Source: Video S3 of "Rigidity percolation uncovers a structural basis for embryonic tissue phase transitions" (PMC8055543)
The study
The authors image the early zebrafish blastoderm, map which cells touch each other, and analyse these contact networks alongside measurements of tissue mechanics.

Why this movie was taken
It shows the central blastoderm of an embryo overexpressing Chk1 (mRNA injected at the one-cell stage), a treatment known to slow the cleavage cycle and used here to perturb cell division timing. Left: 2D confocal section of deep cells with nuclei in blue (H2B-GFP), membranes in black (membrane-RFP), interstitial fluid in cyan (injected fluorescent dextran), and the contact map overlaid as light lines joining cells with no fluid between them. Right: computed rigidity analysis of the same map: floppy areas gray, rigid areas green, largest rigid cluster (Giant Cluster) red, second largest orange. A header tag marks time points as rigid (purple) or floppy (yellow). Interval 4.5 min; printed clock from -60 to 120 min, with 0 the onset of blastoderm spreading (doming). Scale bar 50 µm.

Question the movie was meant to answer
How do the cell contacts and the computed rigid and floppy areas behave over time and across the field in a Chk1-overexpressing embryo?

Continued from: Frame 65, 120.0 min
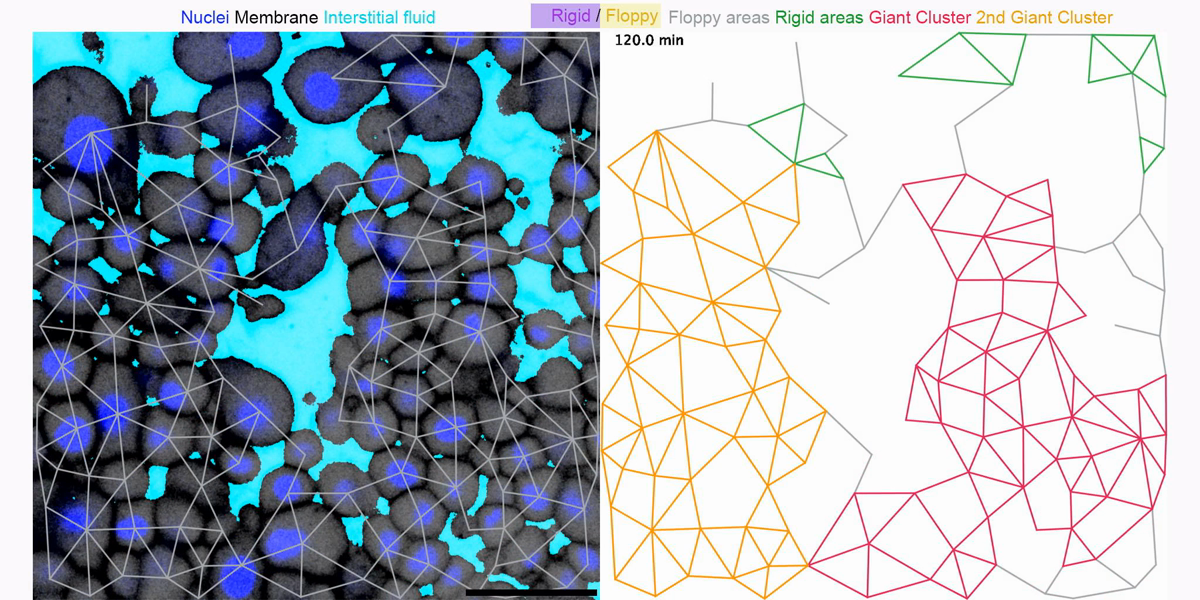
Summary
Adhesive contacts between the blastoderm's deep cells resist deformation only when they are well cross-linked; in the model, a few lost links can turn a rigid network floppy. At -60 min, large cells already form one Giant Cluster, with about half the links, beside a loose, fluid-rich flank; by -37.5 min it holds nearly 90%. At doming onset (-1.5 min) it collapses to about 7%, although many contacts survive. Recoveries at 12, 30 and 52.5 min alternate with losses at 21 and 39 min. From 70.5 to 102 min the tissue is scored rigid although fluid gathers in a large pool, because packed, mostly smaller cells form a well-triangulated band along two of its sides. At 111 and 120 min two stiff blocks meet at one shared cell, giving a mixed tag. Throughout, staggered divisions contribute smaller cells (mapped cells roughly triple), and contacts are lost and remade locally. Fluid both shifts and increases in this plane, from about 8% at -37.5 min to 22% at 88.5 min and 16% at the end. Cell movement through the section may account for some of these changes.

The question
Contacts and rigidity fluctuate in time and differ across the field. Rigidity is not lost once and then restored; it collapses around doming, wavers through 52.5 min, returns from 70.5 min, and ends divided. In the study's companion movie, apparently of an untreated embryo, the field has a single collapse around 0–9 min and a recovery within the hour to a Giant Cluster with about 80% of links. Here interior cells average only about 3.6–4.4 contacts from -1.5 min onward, around the critical value of about four (PMC13278970), so where links lie matters more than their mean number: the tissue is floppy at -1.5 min with about 4.1 and rigid at 79.5 min with about 4.0. Rigid and floppy areas coexist even at "rigid" time points: compare -60 and 93 min with the mixed maps at 34.5 and 120 min. Late rigidity lies mainly among packed small cells, while sparse chains beyond the pool stay floppy. The movie answers the descriptive question clearly, but only partly explains the cause: it shows one embryo in two dimensions and infers rigidity from contacts. Maps are fresh only about every 9 min (34.5 and 75 min are carried over), and the -1.5 min section is blurrier than its neighbours.

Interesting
1. Smaller cells build the densest late network (93 and 120 min). Repeated division may supply more contact partners, or these cells may adhere more strongly. I am confident of the association, not its cause; a packed block of larger cells also becomes rigid. Volumetric tracking of cell size, lineage and contacts, with local adhesion measurements, would test this.

2. Division does not simply detach cells. A second-cluster hub divides at 57 min while still pressed against neighbours, and the mitotic hub at 102 min rounds but keeps several links; yet a cell beside the pool detaches at 75 min with a round nucleus. A round nucleus may still mean imminent mitosis: a fluid-ringed cell at -19.5 min is followed at its site by an anaphase at -10.5 min. I am fairly confident that mitosis is not sufficient for detachment, but not that it is unnecessary. Cell-cycle and cortical-tension reporters imaged in 3D, plus blocking mitotic entry, could separate the causes.

3. The tissue is scored rigid at 84–102 min although cells fill only about 80% of the section. In normal blastoderm, viscosity falls steeply below a cell fraction of about 0.87 (PMC10945604). Pooling fluid in one place, with tight packing elsewhere, may preserve a rigid band that evenly spread fluid would break. The measurement is secure in this plane; whether contact loss opens the pool or fluid pressure pries cells apart is uncertain. Volumetric dextran measurements with local fluid injection or withdrawal would test which comes first.

